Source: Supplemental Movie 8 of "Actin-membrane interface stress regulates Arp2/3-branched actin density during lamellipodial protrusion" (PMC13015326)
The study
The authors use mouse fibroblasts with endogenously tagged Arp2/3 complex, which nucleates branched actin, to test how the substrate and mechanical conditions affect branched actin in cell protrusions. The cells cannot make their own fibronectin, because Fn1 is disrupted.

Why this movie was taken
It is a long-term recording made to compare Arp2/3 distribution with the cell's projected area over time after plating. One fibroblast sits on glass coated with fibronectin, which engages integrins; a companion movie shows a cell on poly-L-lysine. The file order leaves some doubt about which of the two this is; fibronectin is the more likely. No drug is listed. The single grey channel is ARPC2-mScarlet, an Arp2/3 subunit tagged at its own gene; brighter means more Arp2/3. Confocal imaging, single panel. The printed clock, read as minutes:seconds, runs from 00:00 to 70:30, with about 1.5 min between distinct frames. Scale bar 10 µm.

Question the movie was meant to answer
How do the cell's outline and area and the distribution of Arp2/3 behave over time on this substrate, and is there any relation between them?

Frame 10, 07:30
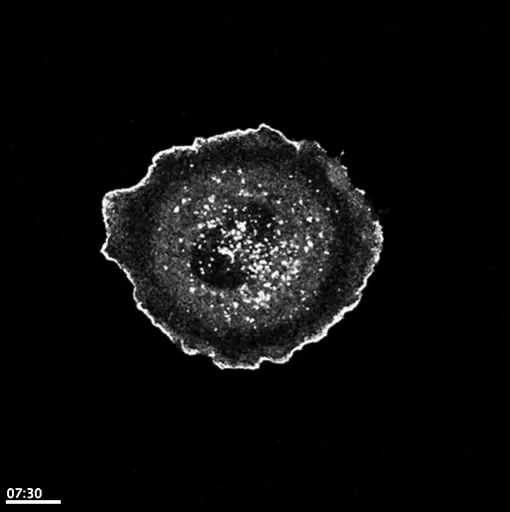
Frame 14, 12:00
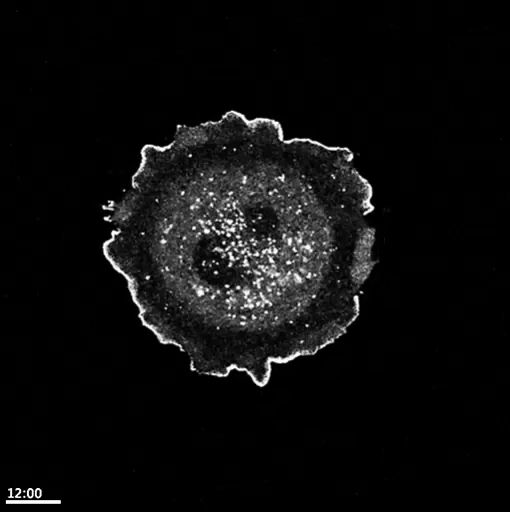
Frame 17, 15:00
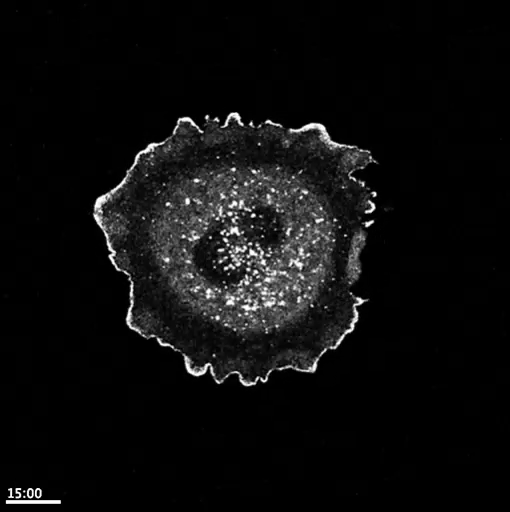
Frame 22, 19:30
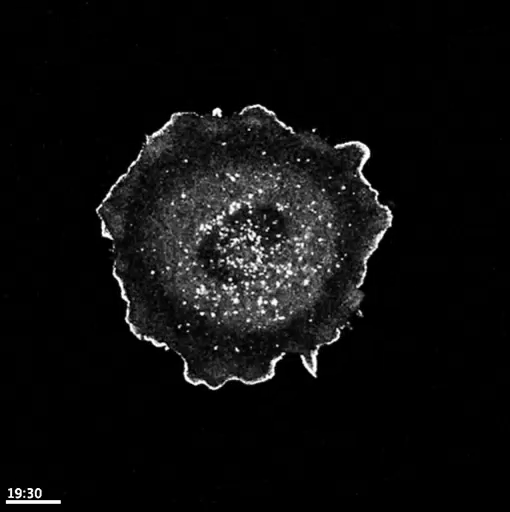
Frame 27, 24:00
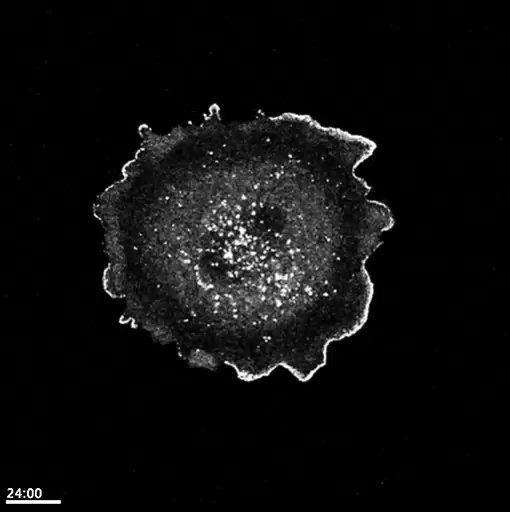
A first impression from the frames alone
Possible earlier failure wave that splits in two and converges opposite its origin, explaining the false polarity at 24:00. Seen: a rimless diffuse ARPC2 patch occupies the right margin at 09:00-15:00. The right edge then recovers while patches lie on both flanks at 18:00-19:30, nearer the top and bottom at about 21:00, and on the upper-left, lower-left and left margins at 22:30-27:00. By 24:00 the right half is well rimmed and the left is fragmentary. Inference: two counter-propagating arms could have met at the far side, so the lopsided state would be the phase of a wave rather than early polarisation. Confounder: separate upper-left patches already exist at 10:30-13:30, so independent failures could mimic an arm. The notes describe pieces of this but do not join them.

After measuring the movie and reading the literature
Gaps in the cell's rim travel around it
In one spreading fibroblast, gaps in the bright Arp2/3 rim appear to move both ways around the edge in jumps, from one side to the far side in about 15 minutes, and the weak side then keeps swapping, so a lopsided snapshot of this cell need not mean it has chosen a direction.

This rests on one cell and one tested episode. No second round cell on fibronectin was available, frames are 1.5 min apart, and no signalling or tension reporter is present, so repeatability and cause are untested.

A spreading fibroblast pushes its margin out behind a thin bright rim of Arp2/3. In places the rim is lost and the edge retreats, leaving a dim patch. The first reader suspected that one failure, on the right, split in two and met itself on the left.

The patches are real. Gaps lie on the right from 09:00 to 15:00, then on the upper and lower right, at top and bottom by 21:00, and on the left by 24 to 28 min. The rimless fraction of the right half falls from 0.51 to 0; the left rises from 0 to 0.64.

Gaps in this cell do move sideways: their correlation peak shifts at 8 to 14 degrees per minute, unmatched in 500 surrogates. A search for two-armed paths picked this episode as the best in the movie, at about 5 um/min, and it beat propagating surrogates (p=0.027 over all times). Randomly relocated patches seldom matched it (p=0.015).

Several results speak against a clean wave. The arms jump by 30 to 60 degrees near 20 min, and some left gaps open before an arm arrives. The upper arm alone is not significant (0.072), and collision is unresolved. A relay of local failures fits better than a continuous wave.

The false-polarity part is stronger. The weak side is right to about 18 min, left at 21 to 30, right at 33 to 39, left at 42 to 54 and right at 57 to 63: four swaps. The autocorrelation reaches -0.61 at 13.5 min and +0.50 at 24 min, beyond 1000 surrogates in each null, and edge velocity agrees; the early part alone is weak (p=0.03 to 0.06). The single PLL cell measured shows no alternation, which is too few to compare substrates. In this cell, then, the state at 24:00 was passing.

The paper does not report this in the text searched. Figure 3 shows this cell, right patch included, but averages round the edge. Lateral travel of edge contractions round spreading fibroblasts is known (PMC2581916), at roughly five times the speed or more. What is left as new is the slow rim relay with alternating poles, in one cell. Many cells on fibronectin, imaged every few seconds, would decide it.

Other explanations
1. Independent local failures that happen to line up: for, early left patches, jumps and the weak upper arm; against, surrogate and relocation tests. About 20%.
2. A whole-cell see-saw of the weak side (period about 25 min) without edge travel, flank patches being in-between phases: for, strong dipole alternation mainly along one axis (variance ratio 4); against, the travelling correlation peak. It may coexist with lateral travel. About 12%.
3. Genuine lasting polarisation at 24:00: against, the dipole is reversed by 33-36 min and again by 42-54. Under 3%.
4. Artefact of segmentation, bleaching, focus or repeated frames: against, gaps are visible in single frames, repeats were removed, two rim measures and edge velocity agree. Under 3%.

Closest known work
PMC2581916 (passages opened) is nearest: in spreading fibroblasts, regions of periodic contraction move laterally at 0.38 um/s, in some cells round the entire circumference, and loss of this travel is proposed as a step to polarity; a cell-averaged value of 1.5 um/s is also given. Same: lateral travel of edge activity round an unpolarised spreading fibroblast. Differs here: about 0.08 um/s, Arp2/3 rim loss imaged, possible two arms, weak side alternating over about 25 min against contraction periods of about 18 s.
PMC3914813 (passages opened): model paper citing lateral waves round many cell types (Dobereiner 2006), bulges that split and travel both ways (Machacek and Danuser 2006) and lamellipodium collapse cycles of about 10 min. Those originals were not opened.
PMC3305346 (abstract only): curvature waves in Dictyostelium, about 35 um/min.
PMC7380942 (abstract only): Rac/Rho waves in polarised cells.
PMC3542403 was not in the collection.

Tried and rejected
Smooth continuous arms: rejected, they jump. Collision with annihilation: mixed, unresolved. The upper arm alone: not significant (0.072). Second chevron at 43.5 min: 1.28, not tested in its own window. Alternation in the early part alone: weak (p=0.03 separable, 0.061 AR1). Substrate comparison of speed or alternation: one cell each, PLL outline spiky and its kymograph noisy, so no substrate claim. Movies 2, 4, 10, 14: viewed, not measured; polarised, cropped or treated cells.

